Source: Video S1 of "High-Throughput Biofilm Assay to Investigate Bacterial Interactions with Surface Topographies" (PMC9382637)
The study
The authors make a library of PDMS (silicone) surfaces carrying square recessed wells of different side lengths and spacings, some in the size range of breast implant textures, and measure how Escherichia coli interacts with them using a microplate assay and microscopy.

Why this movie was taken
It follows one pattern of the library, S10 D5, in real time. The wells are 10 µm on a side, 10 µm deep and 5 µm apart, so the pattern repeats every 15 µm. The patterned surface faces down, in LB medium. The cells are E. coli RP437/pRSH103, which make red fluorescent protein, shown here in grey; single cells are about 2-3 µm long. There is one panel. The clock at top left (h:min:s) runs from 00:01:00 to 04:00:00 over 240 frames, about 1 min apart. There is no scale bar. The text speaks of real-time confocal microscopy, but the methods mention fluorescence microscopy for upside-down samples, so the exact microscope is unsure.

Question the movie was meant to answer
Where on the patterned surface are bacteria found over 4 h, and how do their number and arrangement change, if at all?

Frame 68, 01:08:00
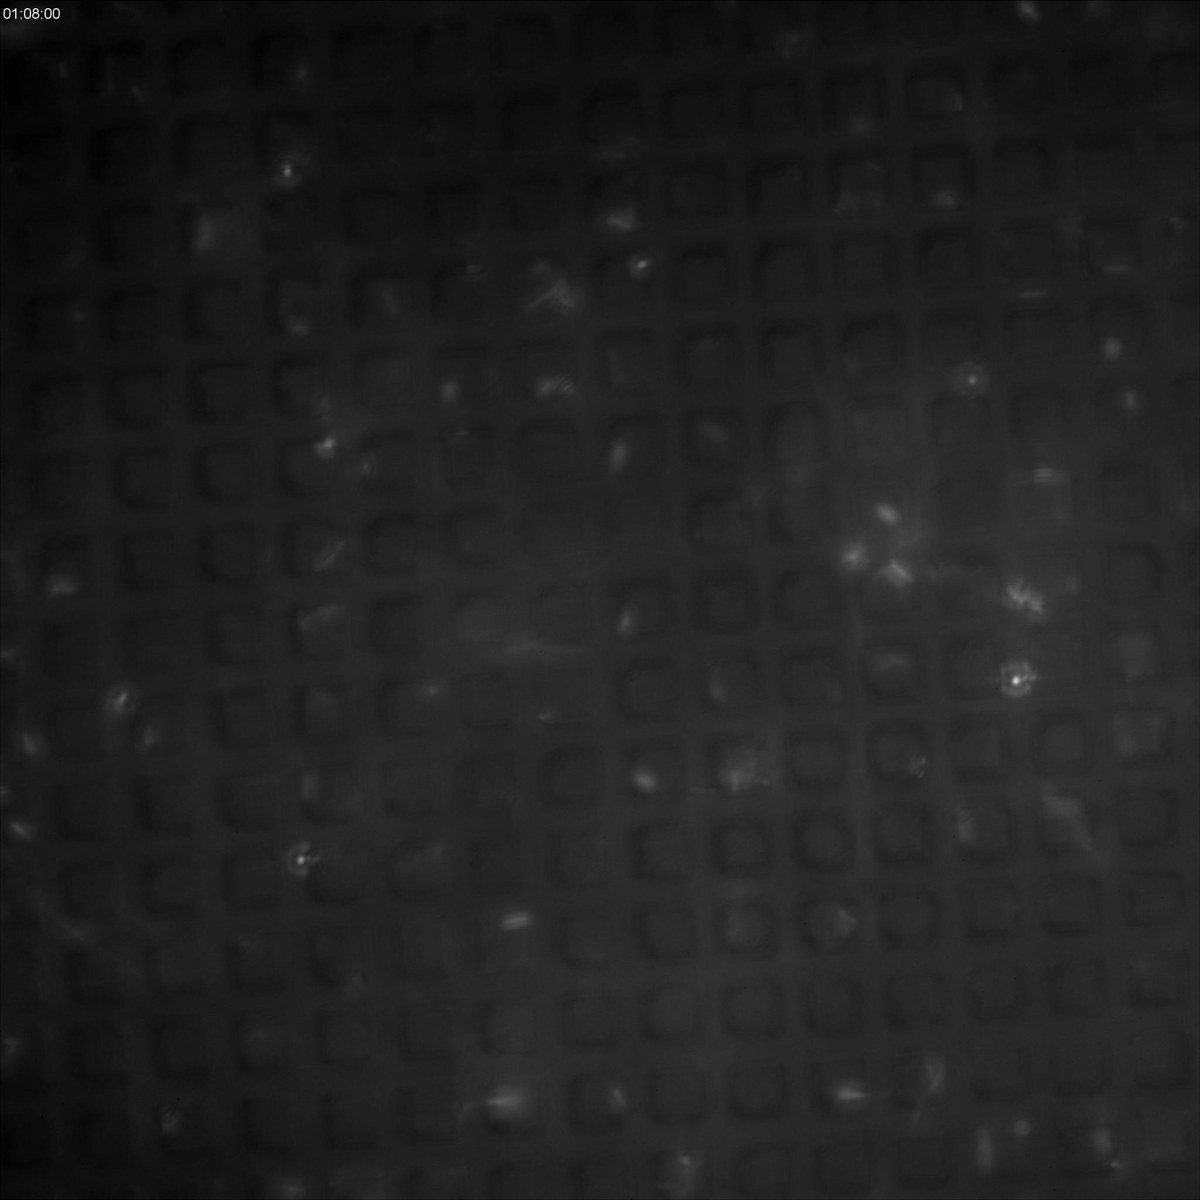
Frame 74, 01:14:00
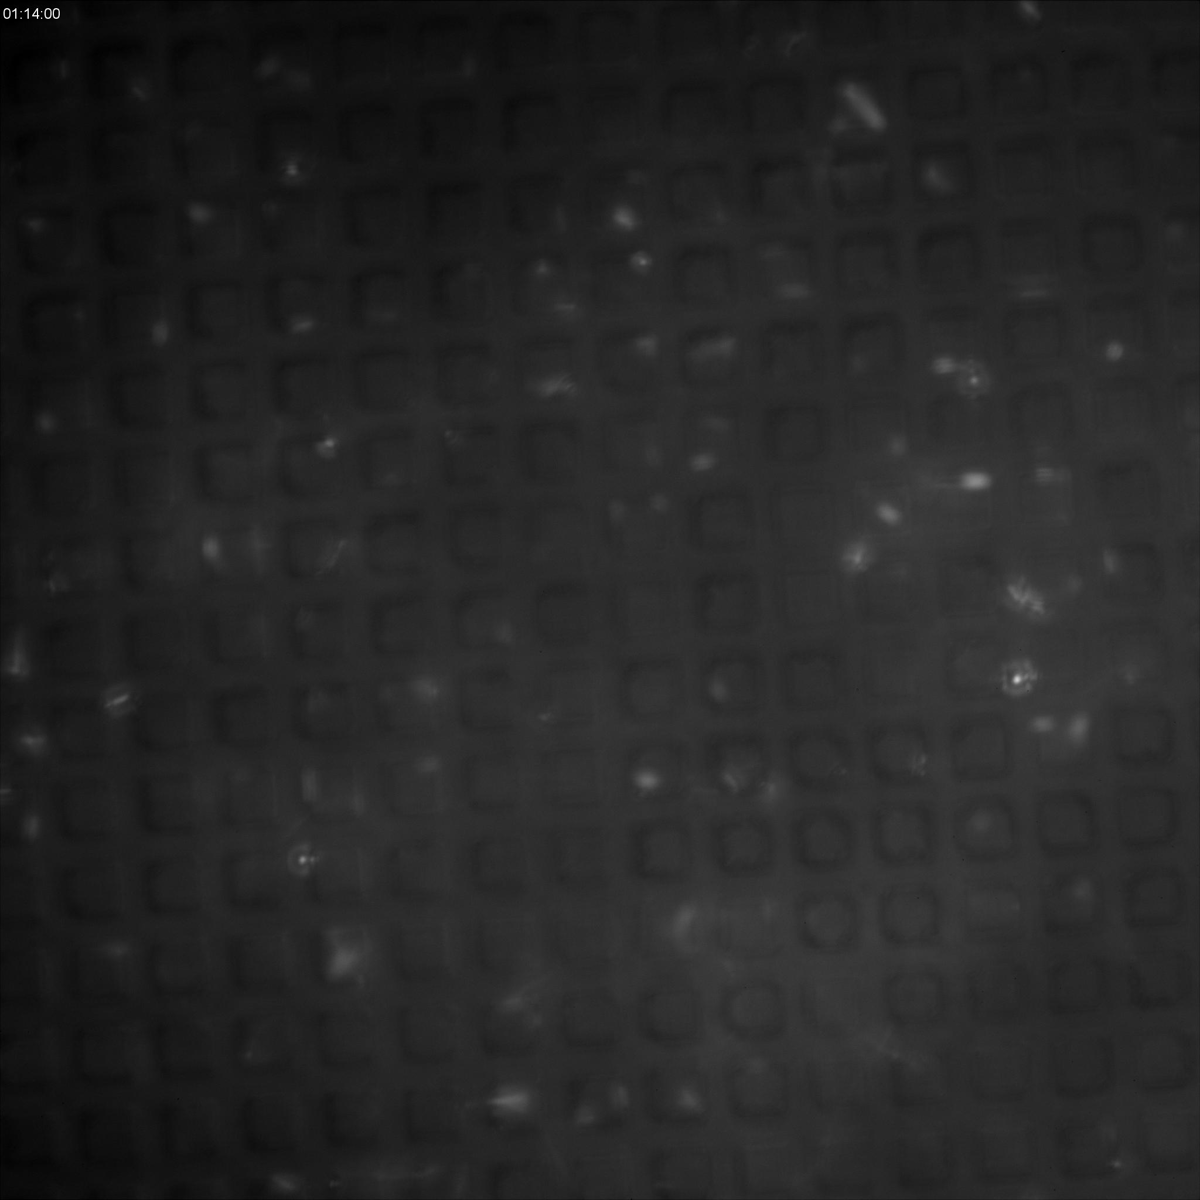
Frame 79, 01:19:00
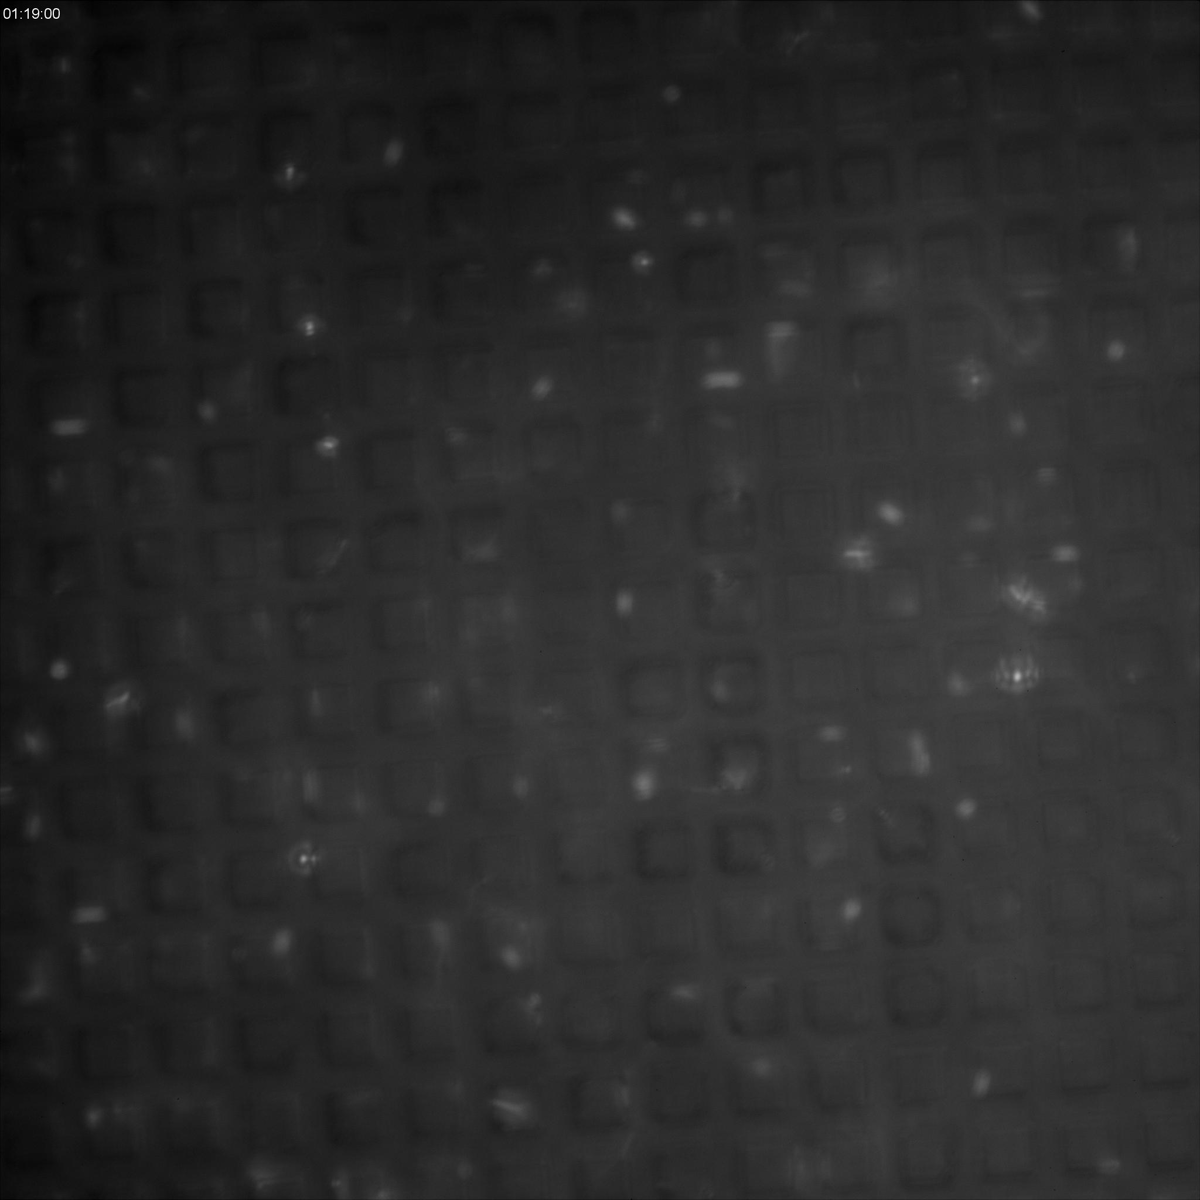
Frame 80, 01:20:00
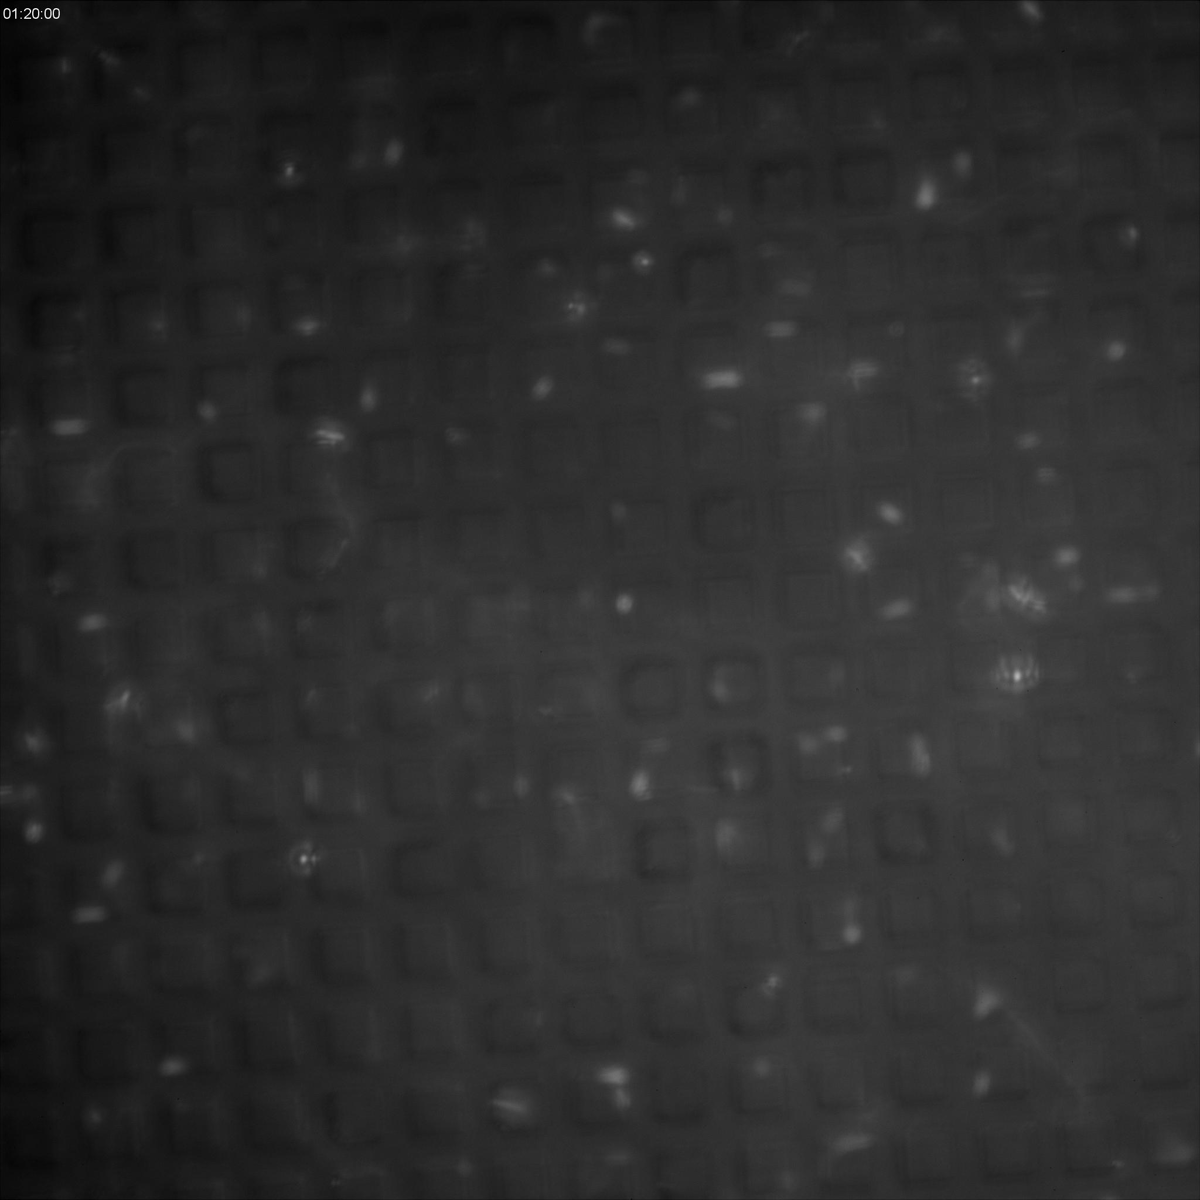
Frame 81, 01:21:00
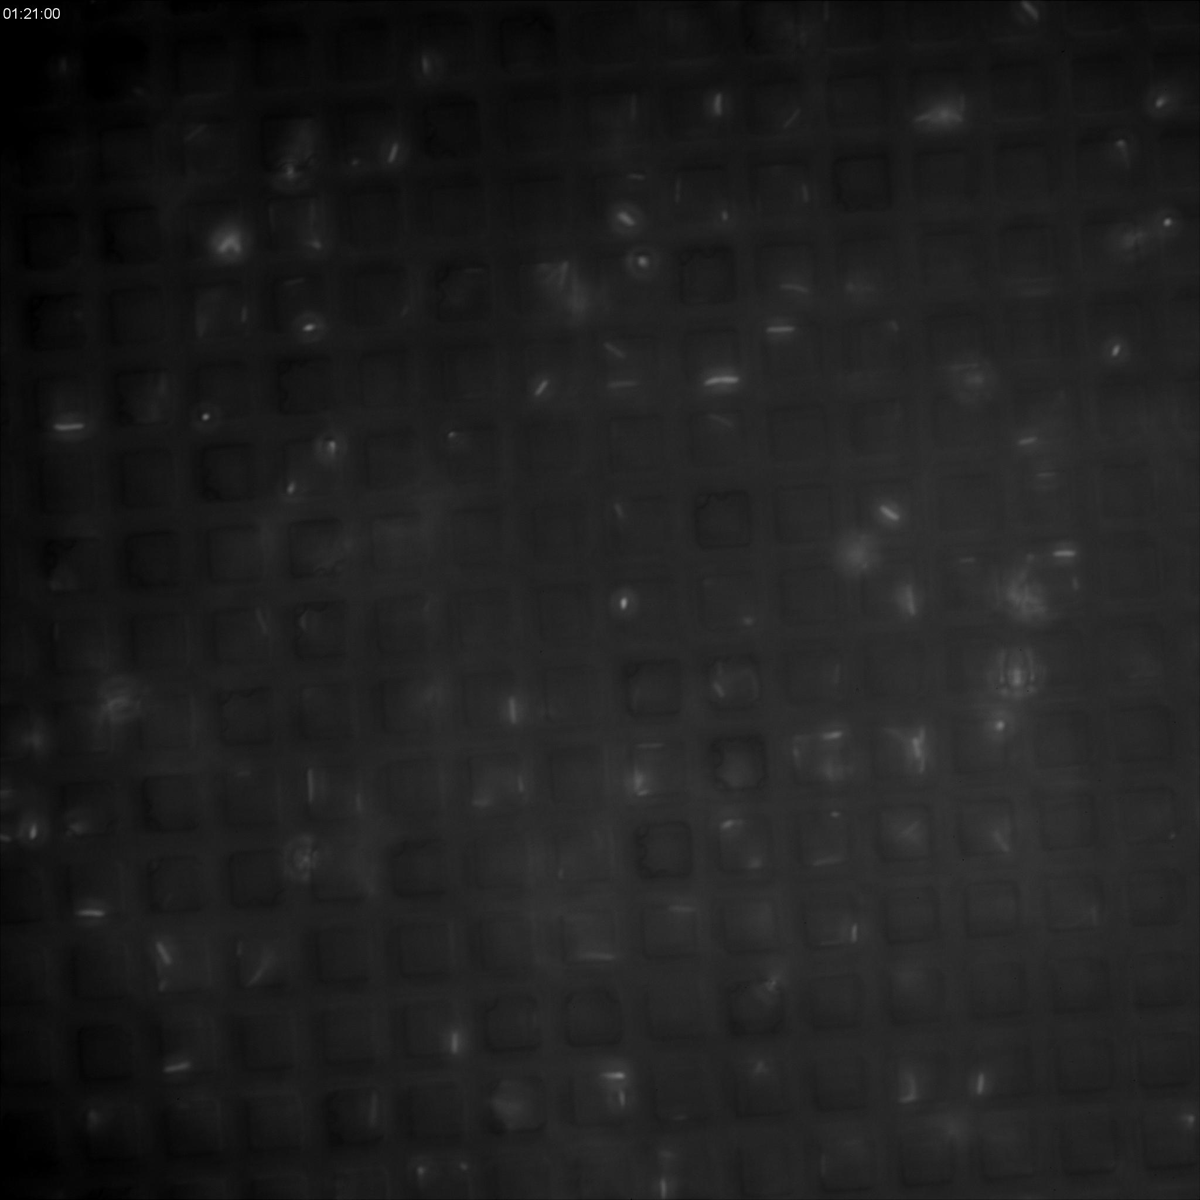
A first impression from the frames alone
Wells change state one at a time, and changed wells hold cells more often: probable wetting switch that controls access. Seen: from about 70 min single wells lose the broad dark margin while neighbours in the same frame keep it. By 82 min only scattered dark wells remain, and by 90-100 min almost none in much of the pattern. Earlier notes found sharp cells about three times as often in changed wells up to 80 min. Established: hydrophobic cavities can trap air that later dissolves. Inference: the medium floods wells independently, so the moment of wetting, rather than well size alone, may set when bacteria can settle. Bacterial oxygen use or secreted surface-active material might speed air loss, and cells at the rim might trigger flooding. This would confound any comparison of topographies by well geometry in short assays.

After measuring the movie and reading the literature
Tiny wells switch state one at a time
Between about 63 and 79 minutes, 99 of 172 tiny silicone wells abruptly lost a rounded dark border at differing minutes, probably because trapped air gave way to liquid, but the movie does not show that this switch decides how many bacteria settle in a well.

Two things cannot be tested here: whether the wells held air, since no channel shows an interface, and whether prewetted or sterile wells would behave alike. The link to bacteria could be tested, and mostly came out against the first reader.

The optical switch is real. I tracked 172 wells. In frames 61-80, 99 step from a broad, rounded dark rim to a thin square outline and none steps back; the two earlier 20-min blocks give 0 and 2. Leaving out the 13 training wells, 86 of 159 are flagged; training on half of them recovers the others' times within two frames. Sham training elsewhere flags 6 to 38 of 159, so the exact count is uncertain. Corner brightness rises in a switching well but not in its neighbours in the same frames (39 of 55). The step takes one frame. Refocus jumps at frames 61 and 81 cannot do this. Neighbours switch closer in time than chance, so wells are not independent (p=0.0055), and more were flagged at the right of the field.

Loss of trapped gas is the likely cause, by inference. The rim is darkest at the corners, like a round meniscus in a square pit, and remaining dark wells have scalloped outlines. PDMS micro-holes are known to lose isolated gas pockets (PMC11762837). Against this, well centres do not brighten, and the plate assay at least used vacuum to remove bubbles.

The switch is not shown to control access. New retained spots number 16 in 558 switched well-min and 9 in 729 unswitched (time-matched p=0.20), and the ridges, which should not depend on flooding, rise too (8 against 1). Occupancy barely changes at the switch, switch time does not predict later occupancy, and five late wells hold more spots, not fewer. Earlier spots do not predict the switch. Spots sit nearer the walls just afterwards, 0.43 to 0.57, but the block-wise fraction is flat and a meniscus would itself distort positions.

The paper reports edge attachment, not this change, and its Figures 4 and S4 show cells in wells by 30 min without mixed states. What remains new is a probable case of known gas loss inside a live adhesion movie, in one field. If it is air, the first hour of this movie should not be read as bacterial preference.

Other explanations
1) Refocus or exposure artefact: explains the jumps at frames 21, 41, 61, 81 and 101 and cells becoming sharp at 81; against it, staggered steps inside 61-80 with unchanged neighbours (39 of 55 pairs). About 0.05 as main cause. 2) Tilt or slow focus drift crossing wells: for it, a plane trend (R2 0.17) and more flagged wells at right; against it, one-frame steps and lone dark wells among switched ones. About 0.05. 3) Loss of another inclusion (oil droplet, dried film): would look the same; not testable. About 0.15. 4) Bacteria set off the switch: earlier spots do not predict it (rho 0.07, 0.00); bulk oxygen use or secreted material not testable. About 0.1 as a contributor. 5) Cells rise simply with time: arrivals per 100 well-min 0.76, 1.61, 1.88 by block, and ridges rise too. About 0.65 as the reason for the reader's threefold difference. 6) Wall shift of spots is optical: a meniscus would move or hide images of wall cells; fits the flat block-wise wall fraction.

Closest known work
Nearest opened: PMC11762837 (passages): PDMS micro-holes (radius 30 um, depth 46 um) hold isolated plastrons whose number falls with time as gas moves into water. Same: PDMS holes losing separate gas pockets. Differs: no bacteria, undersaturated water, larger holes. What is left as new: the (inferred) event in 10 um wells during a live bacterial adhesion assay, timed well by well. Also opened: PMC11780736, plastron lifetime shorter in biofluids than water, air diffusion a main route, no bacteria used; PMC10609157 (one abstract passage), 65% of densely packed small cavities intact after 24 h under water, cavities down to 10 um; PMC4944170, same group's E. coli on face-down patterned PDMS, no report of air loss in the passages found. Not opened, abstracts only: PMC12017620, mammalian cells with and without trapped air; PMC12508712, plastron-mediated repellency of A549 cells. From memory and not found by search: Friedlander 2013 on flagella and topography, which may discuss wetting state.

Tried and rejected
Margin/ridge ratio alone: swamped by shading and refocus. Strict step threshold: only 13 wells, then used to train the classifier, checked by held-out and sham training. Late switching in 81-100: unusable (12 down, 18 up). Switched wells hold cells more often: not reproduced, and the ridge control rose too. Cells triggering the switch: no association. Independence of wells: rejected. Wall relocation: suggestive, but optical confound and flat block means. The 25 arrivals were viewed as strips; some are dim or ambiguous. Prewetted, degassed or sterile controls and interface imaging: not possible here.

